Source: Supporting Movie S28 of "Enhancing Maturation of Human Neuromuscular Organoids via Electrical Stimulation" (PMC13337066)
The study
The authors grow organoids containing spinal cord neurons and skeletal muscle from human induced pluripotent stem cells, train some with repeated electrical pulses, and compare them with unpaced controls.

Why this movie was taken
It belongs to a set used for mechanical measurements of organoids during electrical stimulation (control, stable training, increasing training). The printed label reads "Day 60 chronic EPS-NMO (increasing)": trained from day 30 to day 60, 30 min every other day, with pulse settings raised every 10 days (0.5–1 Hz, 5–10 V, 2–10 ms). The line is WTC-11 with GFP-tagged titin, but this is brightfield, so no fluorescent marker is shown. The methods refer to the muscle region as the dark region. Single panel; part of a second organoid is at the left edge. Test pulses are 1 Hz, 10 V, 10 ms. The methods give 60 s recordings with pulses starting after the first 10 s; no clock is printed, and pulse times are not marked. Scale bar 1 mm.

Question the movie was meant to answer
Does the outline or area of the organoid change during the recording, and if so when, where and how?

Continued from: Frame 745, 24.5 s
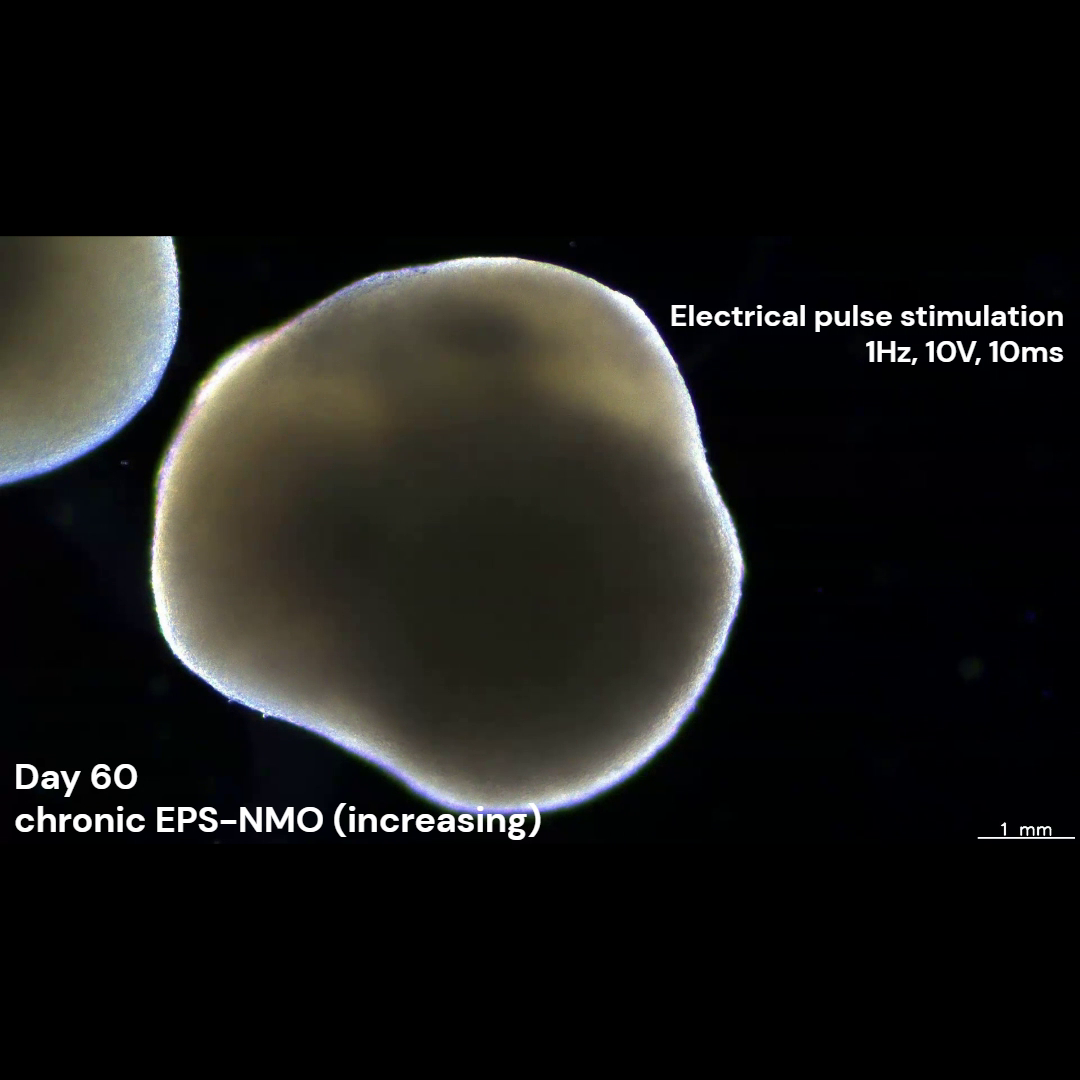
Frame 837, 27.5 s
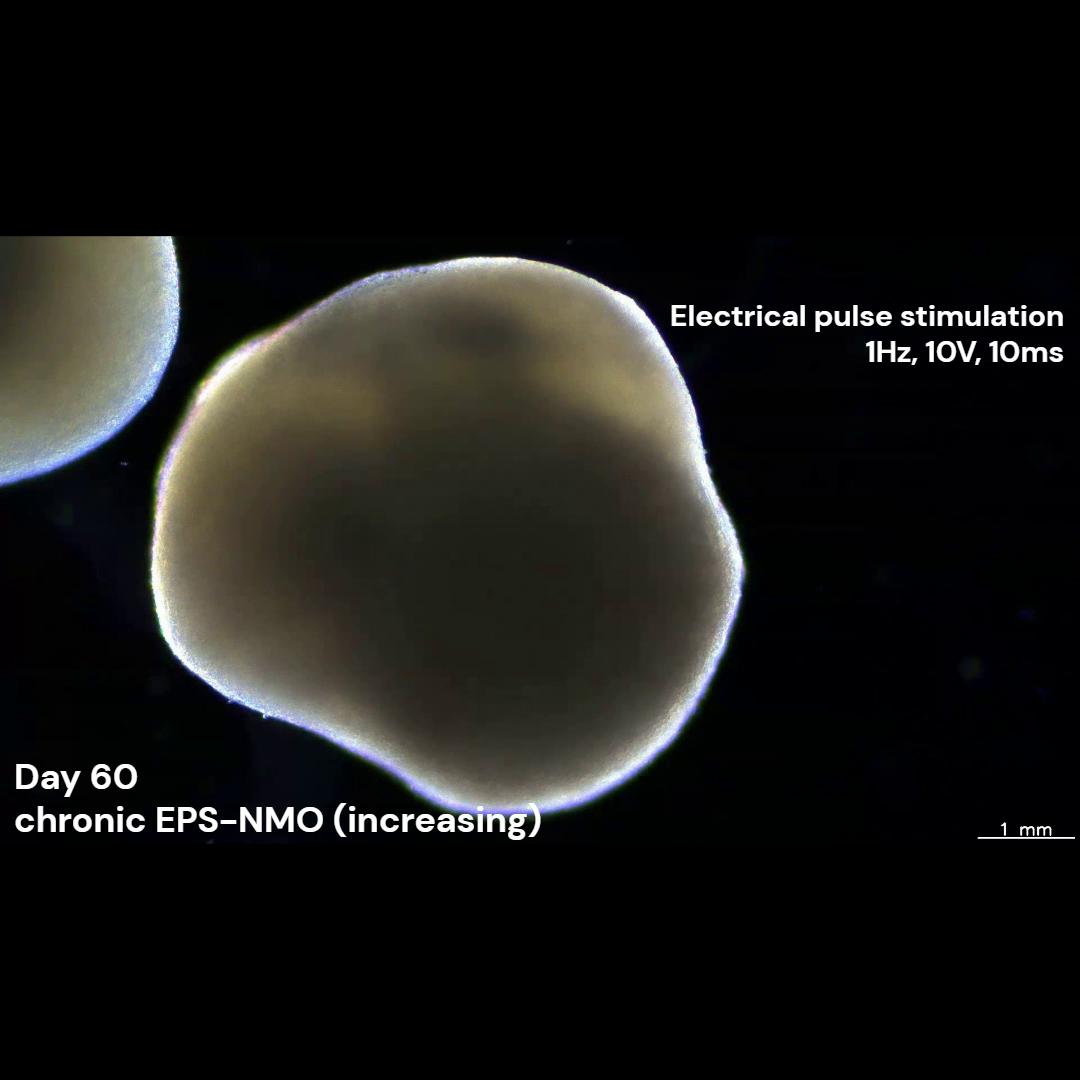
The muscle still responds to every pulse. Three twitches have come and gone since 24.5 s, and at 27.5 s the eighteenth of the recording is under way, with the right-hand indentation already about 15 micrometres in and the lower-right rim moving out. The excursions, about 30 micrometres at both places, are slightly smaller than the 37 and 32 seen between 13 and 20 s.

The indentation returns to the same level before each pulse, so force does not build up, as expected if fibres clear calcium and relax within the second. The set of moving regions also stays the same, giving no sign of recruitment spreading to new parts of the rim. The slight decline could reflect early fatigue, some fibres dropping out, or a change in how the settled organoid deforms.

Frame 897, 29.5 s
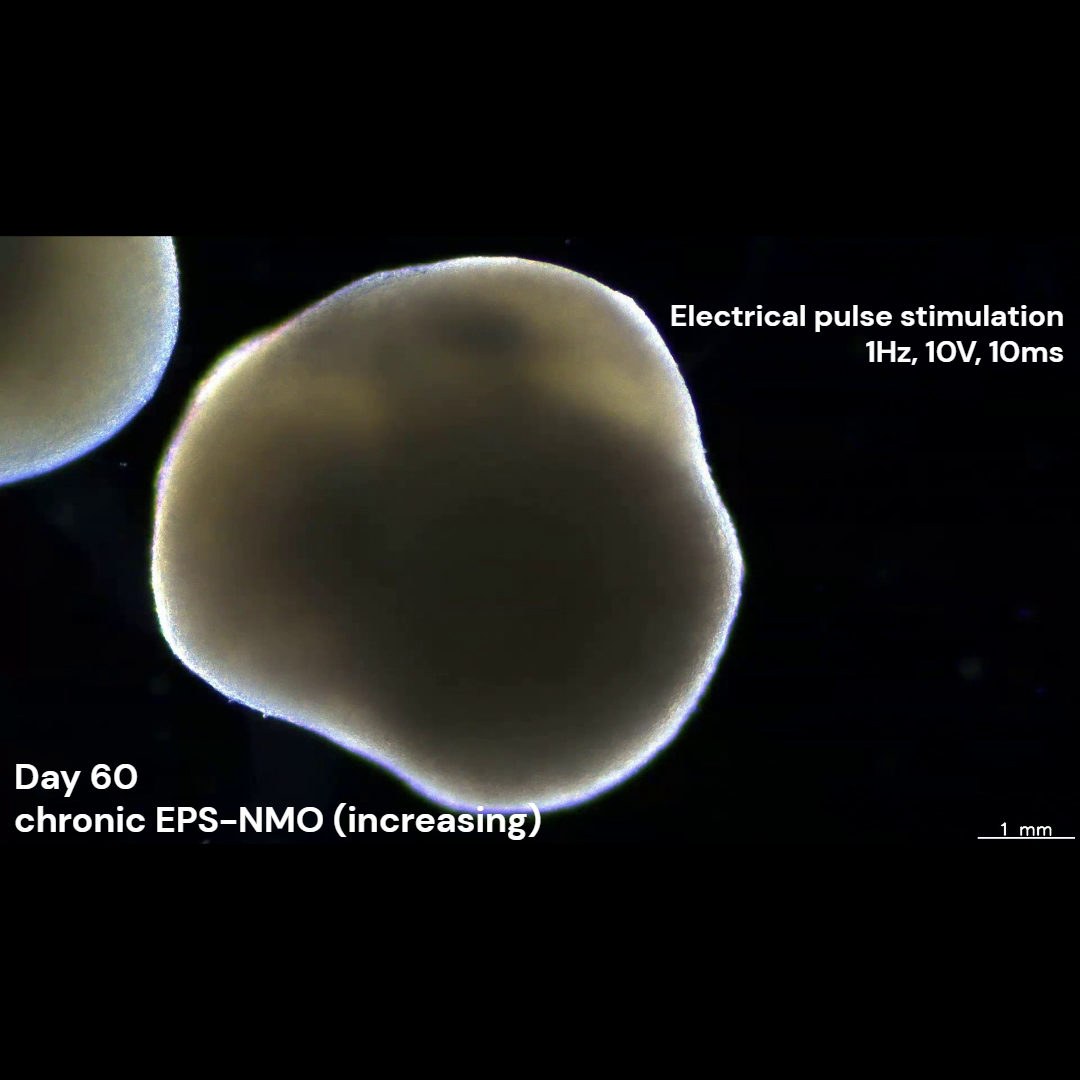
The muscle keeps following the pacing: the eighteenth twitch completes and a nineteenth comes at 28.4 s, again drawing the right-hand indentation in by about 28 micrometres and pushing the lower-right rim out by about 34. At 29.5 s the tissue is back near its between-pulse shape, just as the next twitch is starting.

A shaken dish or drifting medium is a poor explanation, because the neighbouring organoid moves by only about 2 micrometres on each beat and marks fixed to the dish do not move measurably. The response also has a fast rise, a slow return and a reproducible shape with both inward and outward parts. About nineteen beats without a miss suggest that each pulse fires much the same group of fibres, either directly or through their motor neurons.

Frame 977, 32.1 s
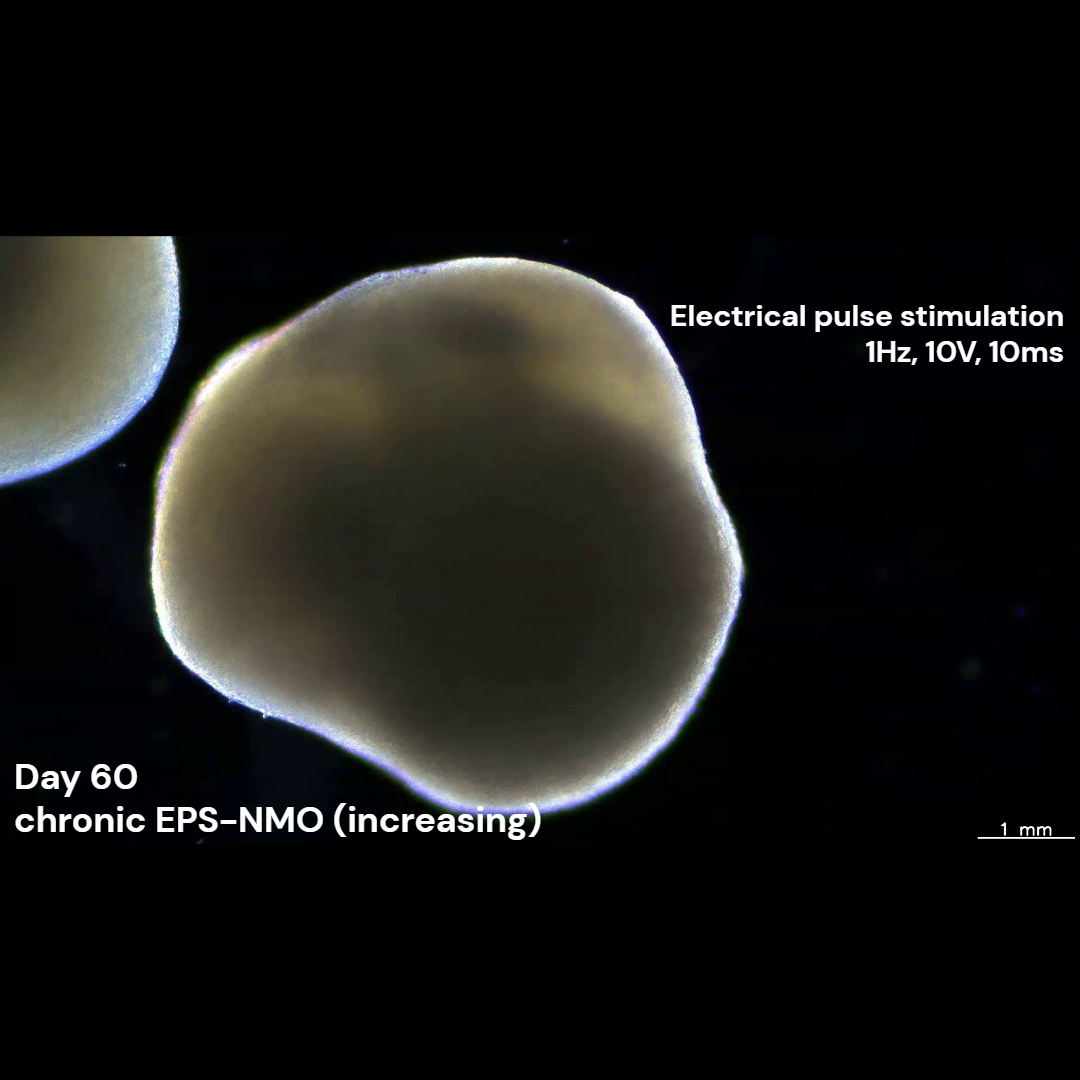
The muscle twitches on schedule at 29.5, 30.4 and 31.4 s, and at 32.1 s the last of these is about two-thirds relaxed. The right-hand indentation is drawn in by about 29 micrometres each time and the lower-right rim moves out by about 27, close to the preceding beats.

The resting level of that indentation is unchanged, so tone is not rising. The upper-left shoulder is different: it still moves in by about 20 micrometres on each beat, but its between-pulse position has crept outward to slightly beyond its unstimulated place. A slow shift at one side without a change in beat pattern fits gradual rolling or stress relaxation of soft tissue better than a change in the contraction itself.

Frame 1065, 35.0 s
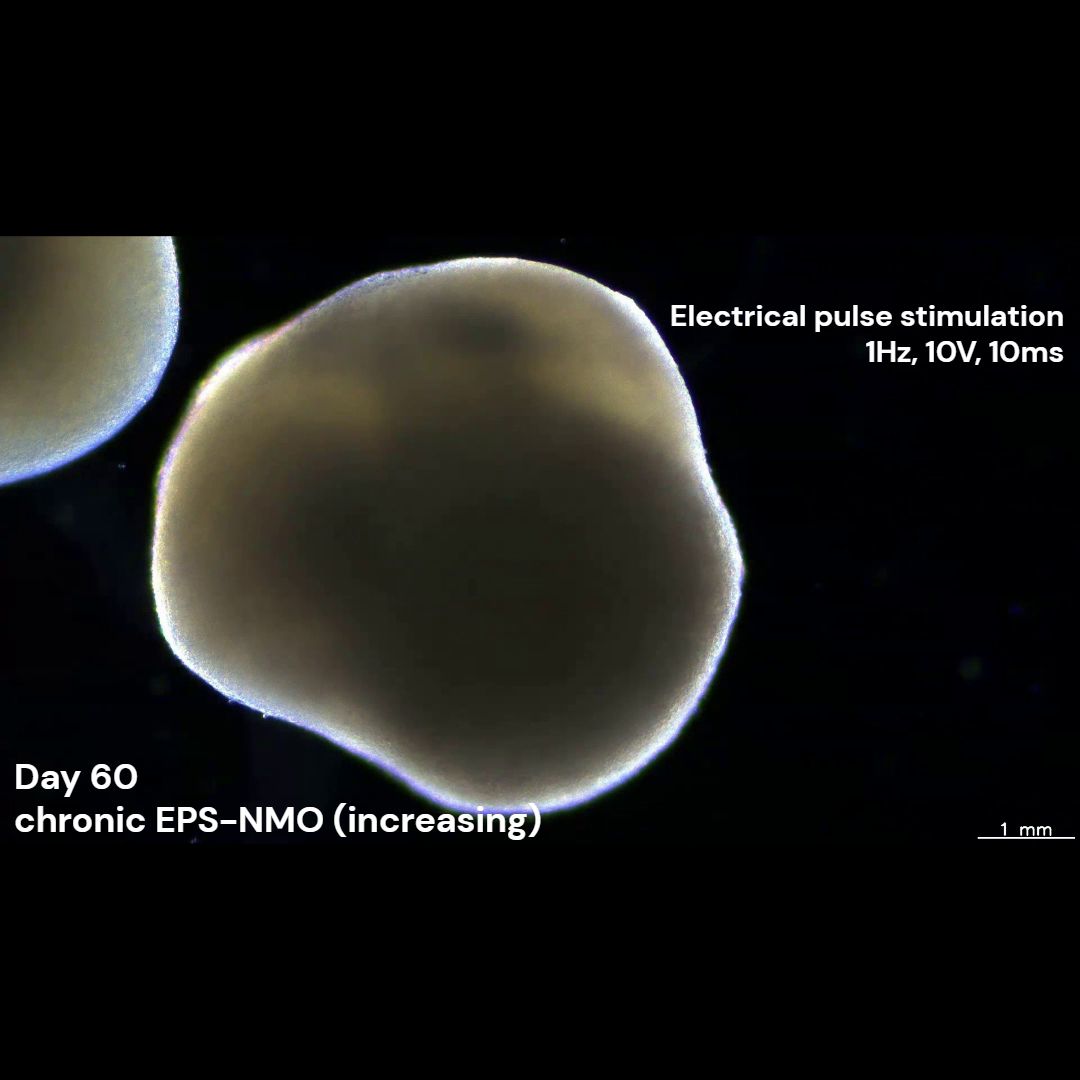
The muscle is nearing the end of a relaxation at 35.0 s. Three twitches began at 32.4, 33.3 and about 34.1 s, the last reaching its peak by about 34.3 to 34.5 s; since then the indentation above the right-hand prominence has eased out by nearly 30 micrometres and the lower-right rim has drawn back in. The sharpest outline of this beat was therefore about half a second earlier, when the indentation was deepest.

The excursions, about 28 micrometres at the indentation and 24 at the lower-right rim, are roughly a quarter smaller than between 13 and 20 s. The beat still arrives each second, so excitation has not failed. Weaker force per beat, fewer responding fibres or gradual resettling could each account for the smaller movement, and the outline cannot separate them.

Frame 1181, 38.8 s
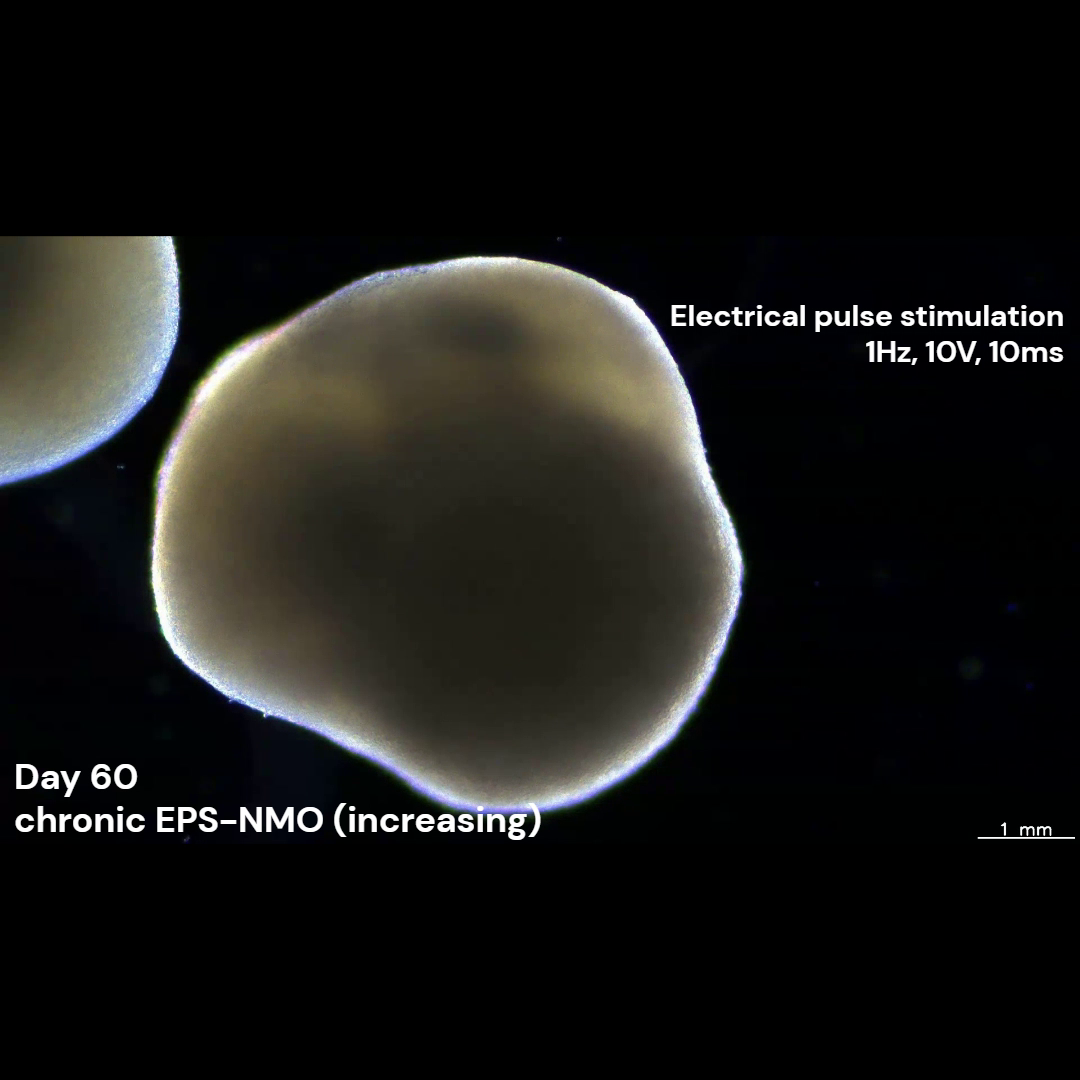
The muscle has twitched four more times since 35.0 s, about once a second, and is relaxed at 38.8 s, just before its next beat. Each beat draws the right-hand indentation in by about 26 micrometres and pushes the lower-right rim out by about 23, with the lower-left rim bulging by about 11.

Almost thirty pulses have now produced almost thirty twitches. The between-pulse shape near the right-hand indentation has not changed since about 15 s, so there is neither summation nor slow contracture. A modest loss of movement without missed beats would suit mild fatigue, such as less calcium released or weaker cross-bridge force, but no activity signal tests that here.

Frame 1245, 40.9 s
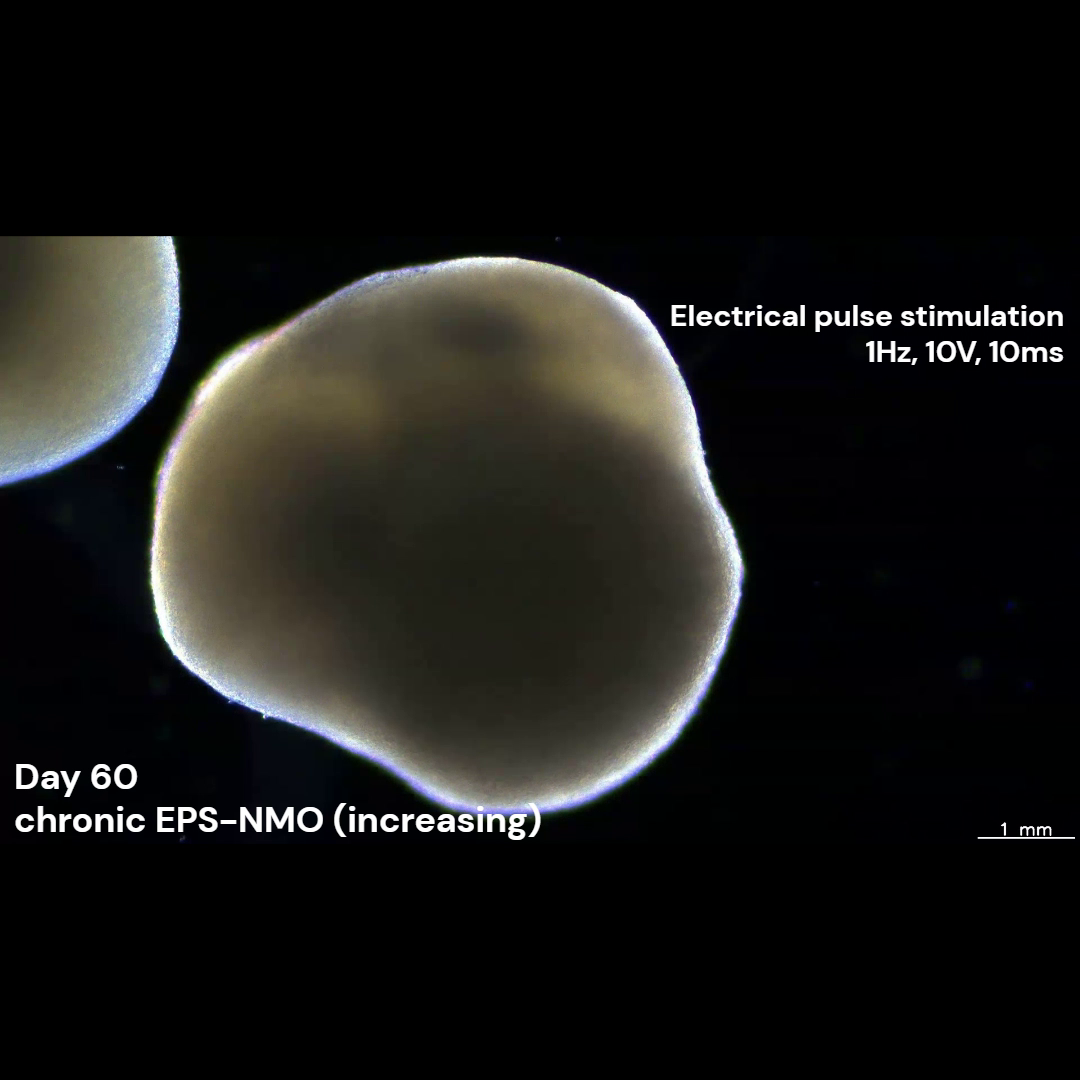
The muscle is at the height of a twitch at 40.9 s, with the indentation above the right-hand prominence drawn in by about 26 micrometres and the lower-right rim pushed out. This is the third beat of the interval; those at about 38.8 and 39.8 s had the same form and relaxed fully in between. The prominence looks sharpest now because the tissue above it is pulled in, while its tip stays nearly still.

The whole rise takes only about a quarter of a second, consistent with excitation reaching many fibres almost together, as a field pulse would do. The upper-left shoulder moves inward on the same beat, so fibres near the right-hand edge are not acting alone. Pulses are unmarked, but the steady 1 s rhythm, absent before stimulation, makes spontaneous firing an unlikely driver.

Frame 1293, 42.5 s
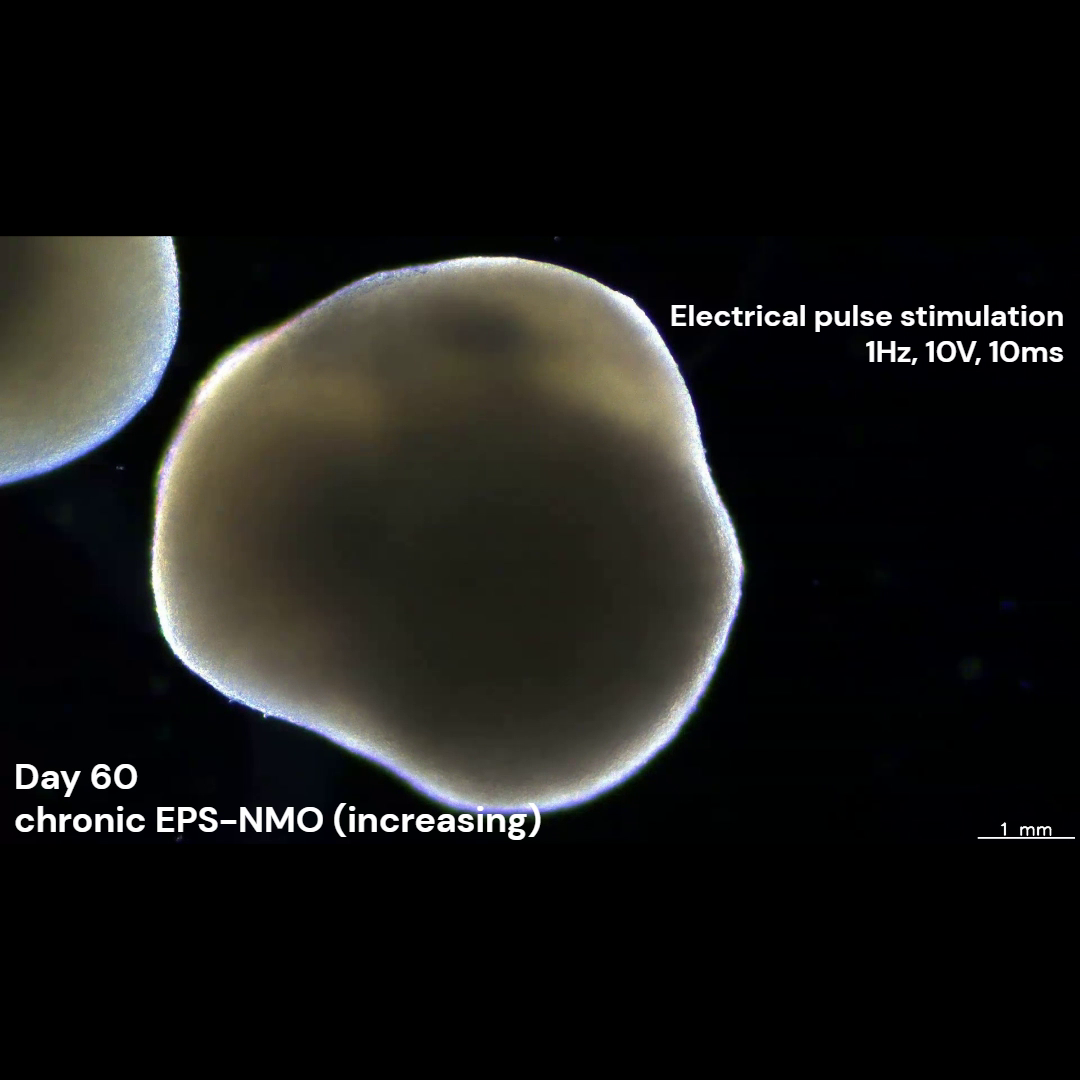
The muscle relaxes from the 40.9 s beat, twitches again at 41.7 s and is nearly relaxed by 42.5 s. The right-hand indentation moves in by about 25 micrometres and returns, and the lower-right rim moves out by about 22, much as on the preceding beats.

With just over thirty twitches recorded, each ending at the same between-pulse position, calcium removal and elastic recoil are keeping pace with the stimulus. The response has settled into a nearly constant size and shape, as expected if each pulse activates a similar group of fibres.

